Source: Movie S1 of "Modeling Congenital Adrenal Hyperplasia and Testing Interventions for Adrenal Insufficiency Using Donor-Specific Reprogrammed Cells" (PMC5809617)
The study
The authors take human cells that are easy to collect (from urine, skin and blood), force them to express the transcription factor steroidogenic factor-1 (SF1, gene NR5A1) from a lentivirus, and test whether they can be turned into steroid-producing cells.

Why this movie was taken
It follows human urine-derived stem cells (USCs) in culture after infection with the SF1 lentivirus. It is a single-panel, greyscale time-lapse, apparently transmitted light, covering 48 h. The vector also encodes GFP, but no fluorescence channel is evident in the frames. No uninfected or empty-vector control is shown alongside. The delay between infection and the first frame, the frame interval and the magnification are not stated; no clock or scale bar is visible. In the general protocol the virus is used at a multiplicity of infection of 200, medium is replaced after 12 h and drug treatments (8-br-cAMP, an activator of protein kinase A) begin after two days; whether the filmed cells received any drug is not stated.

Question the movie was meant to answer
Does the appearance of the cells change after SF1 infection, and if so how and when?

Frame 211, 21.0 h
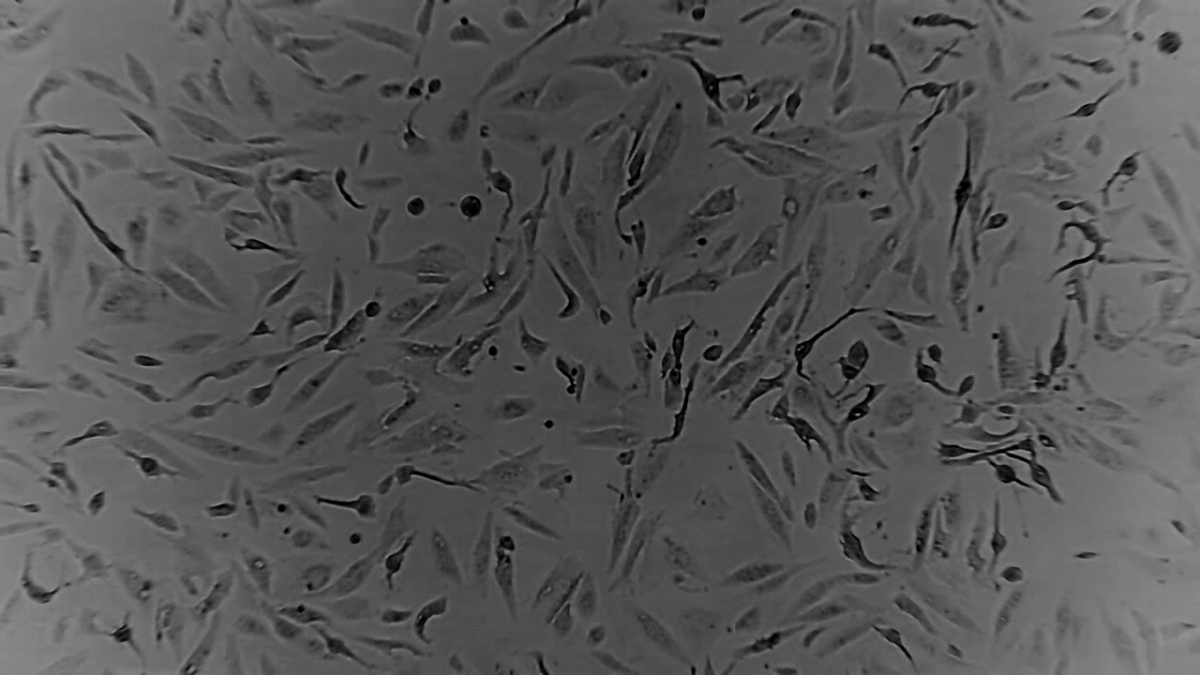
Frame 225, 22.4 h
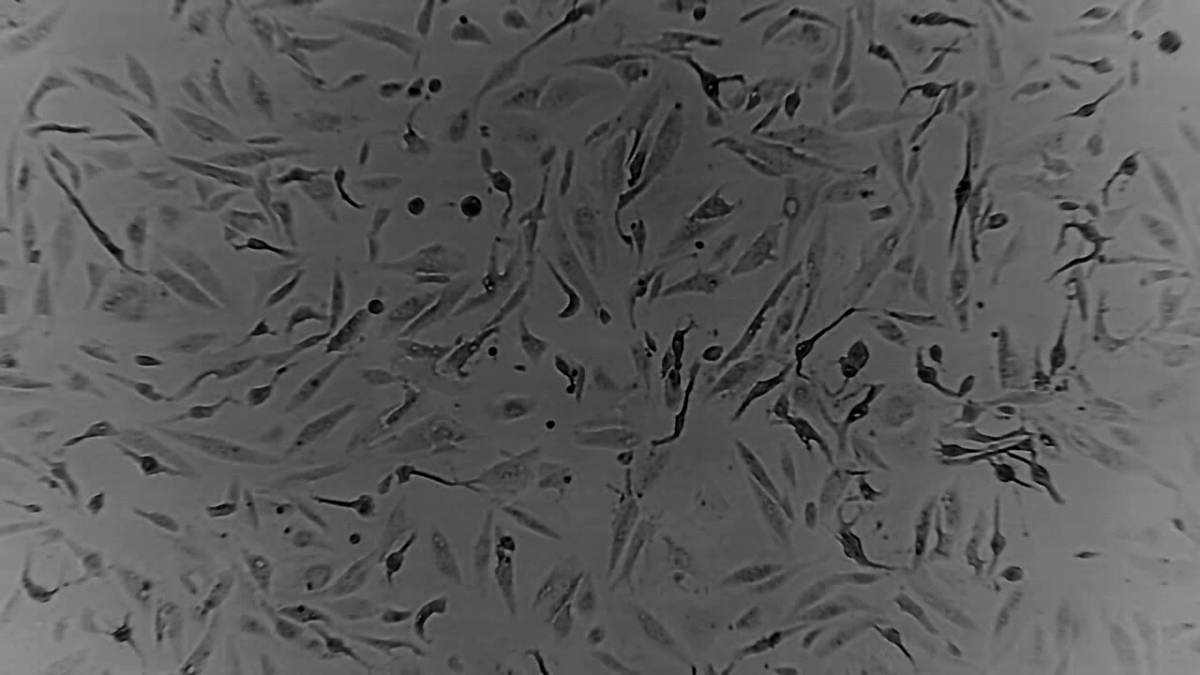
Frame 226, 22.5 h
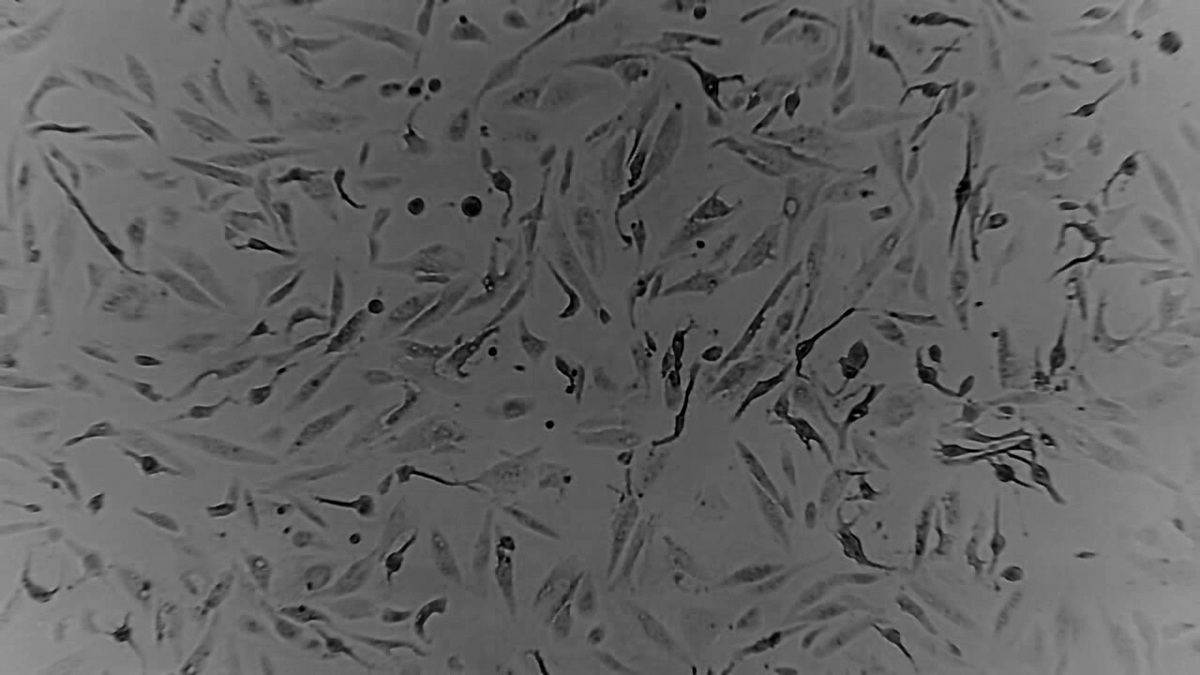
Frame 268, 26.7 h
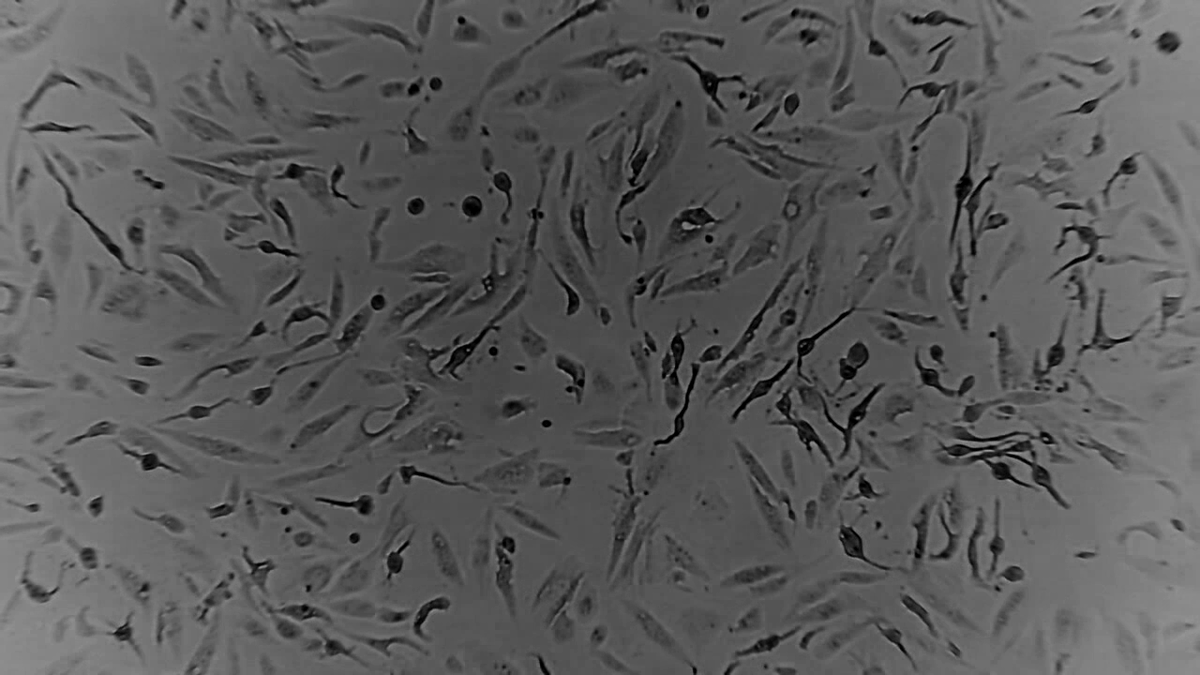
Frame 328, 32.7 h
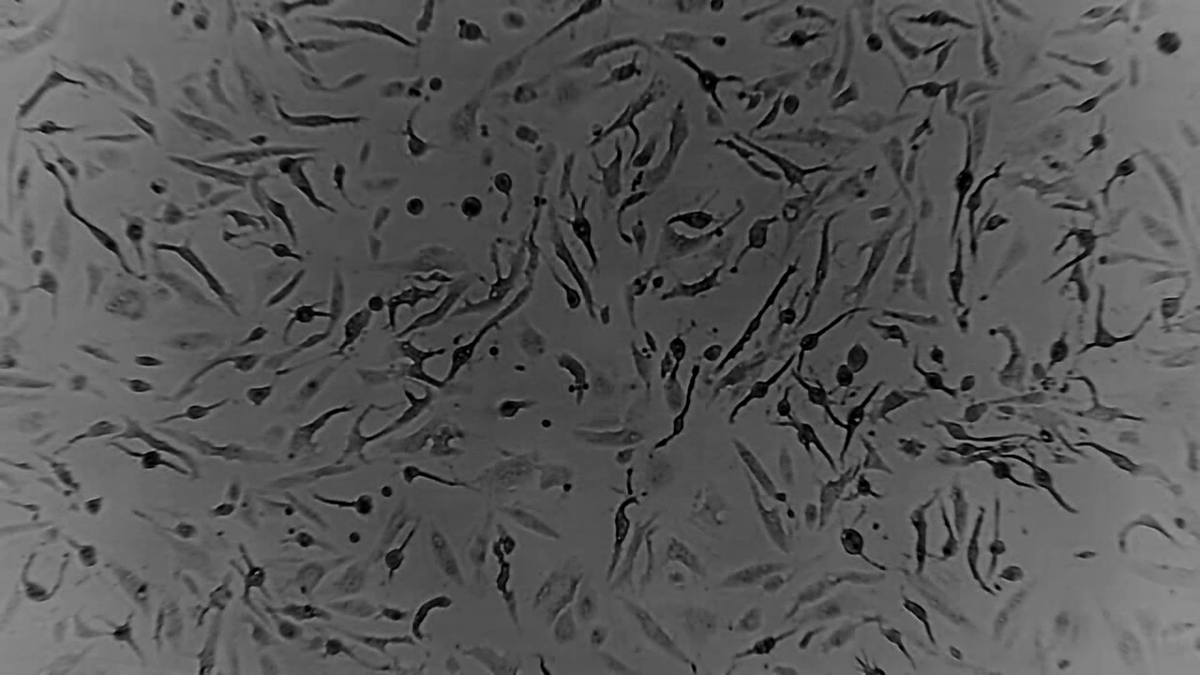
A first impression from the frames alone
Long tails turn into fixed rows of beads while the cell body remains. Seen: a spindle's upper tail is continuous at 18-26 h, ragged or dotted by 30-34 h, and a row of dots by 37-48 h, while its body becomes round and stays in place. The lower-left loop and another lower-right tail also end as beads, so this recurs. Known: thin membrane tubes pearl when tension outweighs cytoskeletal support; degenerating neurites bead; migrasomes form on retraction fibres. Inference: the tails may lose internal cytoskeleton while tethered, or shed migrasome-like vesicles. This would be a local process-loss programme distinct from whole-cell death.

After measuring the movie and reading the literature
Shrinking cells leave rows of beads behind
As urine-derived cells shrink after receiving SF1, some leave thin threads that become rows of small fixed beads, but in the example singled out the beads lie on ground vacated by a neighbouring cell, while the named cell's own tail thins and disappears.

There is no control movie and no membrane or viability marker, so cause and mechanism cannot be tested here. What can be tested is whether tails become fixed beads, and whose tails they are.

Urine-derived cells given SF1 shrink and become stellate, as the paper reports. Fixed beads are real: at the right edge three spots keep their places within about a pixel from roughly 35 to 47 h, with local drift of half a pixel or less for most of that time.

The first reader's parentage for them is wrong. The named spindle's tail and the bead row are parallel lines about 15 pixels apart that coexist for about an hour. The beads stand where the tip of the cell above had been. The named tail loses its far end at 27-28.5 h and shrinks away, leaving one faint residue; its body rounds in place. Of the three tails named, none clearly became a full bead row in place, though the lower-left loop turned lumpy.

I then looked further. Of eight closely examined sites, chosen by eye, four show dotted rows on ground a cell had left, and in two of those a thread is seen before or with the beads. One further attached process turned lumpy. Against this reading, the right-edge thread is barely detectable in the lower half of the strip and undetected in the upper half. A survey of spot rows exceeded chance both early and late, so it does not show that rows arise with the shrinkage.

The likeliest explanation is ordinary: a shrinking cell leaves an adherent membrane thread which swells or breaks into beads. Human mesenchymal stromal cells have been filmed doing this, and pearling of retraction fibres and model tubes is published. The identity of the beads is inference. Swelling of attached processes may also occur, and death of some processes is not excluded.

The source paper partly shows this. Fig 4V has thin, knobbly or dotted threads in cells with induced SF1 and not in vehicle cells, and Fig 1G has knobbly GFP-filled processes. Beads are not described in the passages read. That contrast suggests that the threads accompany SF1-induced shrinkage, but it does not show a separate process-loss programme. What is left as new is only the setting, and interest is low.

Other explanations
(1) Cytoskeletal loss with swellings in processes that stay attached, the reader's idea: about 18%. For: the lower-left loop and (752,497) become lumpy while joined to their cells. Against: the main named tail detaches and shrinks instead, and the lower-right tail stays largely continuous. It may operate beside the main explanation. 
(2) Fragments of dying processes or apoptotic debris: about 8%. For: debris lies close by, and no viability marker was filmed. Against: the named body keeps shape and contrast to the end; the paper reports two months without loss of viability. 
(3) Drifting debris in chance rows: about 3%. For: many rows are expected by chance (37.8 of 59). Against: right-edge spots appear together and stay fixed. 
(4) Compression or sharpening artefact: about 1%. Halos, blocks and repeated pictures in threes exist, but spots persist across dozens of distinct pictures.

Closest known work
Nearest: PMC9926842 (opened, passages). Human bone-marrow MSCs form migrasomes on retraction fibres by migration and by membrane retraction, filmed in phase contrast; fibres later degrade and leave detached beads. Same: human mesenchymal-like cells, retraction in place, substrate-fixed beads. Differs: no SF1, membrane label, higher resolution. Left as new: only the setting, SF1-treated urine-derived cells. 
PMC9950420 (opened, passages): swellings on retraction fibres; a tension jump pearls a model tube. Same: possible mechanism; differs: cells and model tubes. 
PMC7617726 (opened, passages): retractosomes form when retraction fibres break and pearl into beads on a string. Same: geometry and sequence; differs: 50-250 nm, probably smaller than these spots (movie scale unknown). 
PMC6393535 (opened, passages): cAMP-elevating drugs give MSCs a transient neuron-like shape; no beads in the passages read. 
PMC9959402 (opened, passages): review linking SF-1 to cytoskeletal dynamics and VAV2; no beads in the passages read.

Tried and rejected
A first puncta count was not specific: 176 at frame 100, 186 at 328, 235 at 466; the refound fraction rose from 0.19 to 0.64, but windows differ in spacing and the culture slows. A second survey with a jitter null found an excess of rows early and late and accepted many non-beads; it served only to find sites. A first run of that survey returned no output. The automatic path jumped on the lower-left right arm and the intended smooth control covered only part of a tail, so neither is relied on. Drift was rejected as the cause. Three other close-up sites, (505,505), (479,480) and (841,289), gave no clear row of three or more, and (752,497) is an attached process.

